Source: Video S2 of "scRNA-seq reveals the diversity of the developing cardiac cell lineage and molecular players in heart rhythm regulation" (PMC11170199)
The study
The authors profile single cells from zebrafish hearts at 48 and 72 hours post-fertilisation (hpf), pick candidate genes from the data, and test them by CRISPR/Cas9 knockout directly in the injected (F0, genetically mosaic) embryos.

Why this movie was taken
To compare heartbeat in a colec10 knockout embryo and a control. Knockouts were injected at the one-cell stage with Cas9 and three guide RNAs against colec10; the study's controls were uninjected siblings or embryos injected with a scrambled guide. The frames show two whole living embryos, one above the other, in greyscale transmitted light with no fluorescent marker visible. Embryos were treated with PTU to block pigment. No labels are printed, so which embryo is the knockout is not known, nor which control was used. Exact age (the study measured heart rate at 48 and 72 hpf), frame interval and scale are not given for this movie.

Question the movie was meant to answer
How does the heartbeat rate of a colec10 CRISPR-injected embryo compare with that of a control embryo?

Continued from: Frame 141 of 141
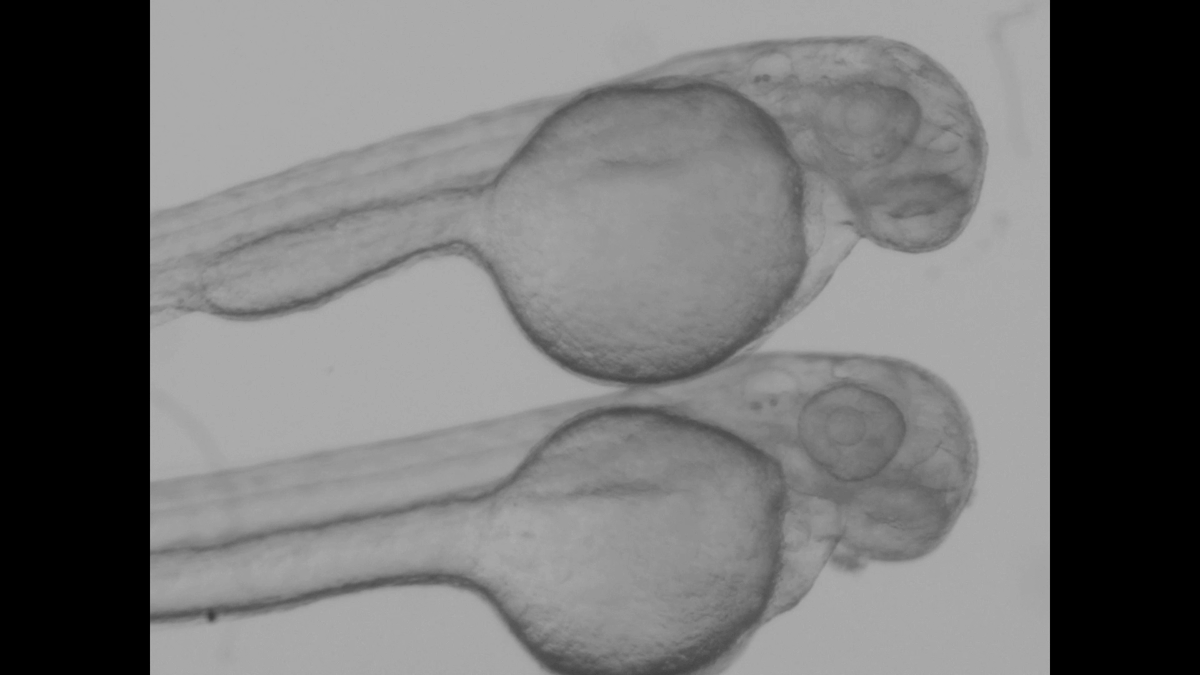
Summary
Each embryo's heart is a looped two-chambered pump. From other work, contraction starts at the venous inflow and passes through the atrium to the ventricle (PMC3473062).

In the lower embryo, blood streamed over the yolk toward the ventral end of the heart. The ventral chamber there, probably the atrium, darkened with blood, then cleared abruptly as the dorsal chamber, probably the ventricle, filled and dropped a rounded lower wall beside the yolk. The ventricle then drew up while the atrium refilled. Nine fillings began, near frames 11, 27, 42, 57, 73, 88, 103, 118 and 134, averaging 15.3 frames apart and varying by less than a frame. The pale patch between heart and head never changed and is not a chamber.

In the upper embryo, the atrium narrowed and creased against the yolk as the ventricle swelled, and the ventricle then drew in. Five beats began, near frames 22, 49, 75, 101 and 128, averaging 26.4 frames apart. No beat was missed in either heart, and each atrial contraction was followed by a ventricular one.

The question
The two hearts beat at clearly different rates. The upper one runs at about 58% of the lower one's rate (26.4 against 15.3 frames per beat), best seen by comparing frames 1–32 and 46–81. The ratio does not depend on the frame interval. If the movie runs at 30 frames per second in real time, which is a guess, the rates are about 68 and 118 beats per minute. Neither embryo is labelled. The study reports that heart rate was significantly lower in colec10 knockouts, so the slow upper embryo is probably the knockout, but this is inference from that report. Two embryos cannot prove a gene effect: F0 knockouts are mosaic, and age matters too, since rate rises from about 137 beats per minute at 48 hpf to 171 at 72 hpf in wild type (PMC13262856).

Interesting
1. The slow heart is slow mainly because it rests longer. From atrial onset to the end of ventricular shortening takes roughly 11 to 13 frames in both hearts, but the upper heart then pauses about 14 frames and the lower about 4 (compare frames 8–16 and 36–46 in the upper). This points to the pacemaker or impulse exit from it, and away from atrioventricular block or slow contraction. Moderate to high confidence. Voltage or calcium imaging of the inflow would separate a slow pacemaker from exit block.

2. The lower embryo's yolk carries a pulsed stream of speckles, probably blood cells, which surges as the ventricle shortens and nearly stops while the atrium contracts (frames 14–24, 86–97). No comparable stream is visible in the upper embryo, which could mean less circulating blood. Low confidence on the difference, because that embryo is rolled. A gata1 red-cell reporter with matched mounting would settle it.

3. The upper embryo's yolk looks slightly larger relative to its head, which could mean slower development, and a stage mismatch could mimic part of a gene effect. Low confidence, because of the roll. Staging by head–trunk angle and genotyping many siblings would test this.

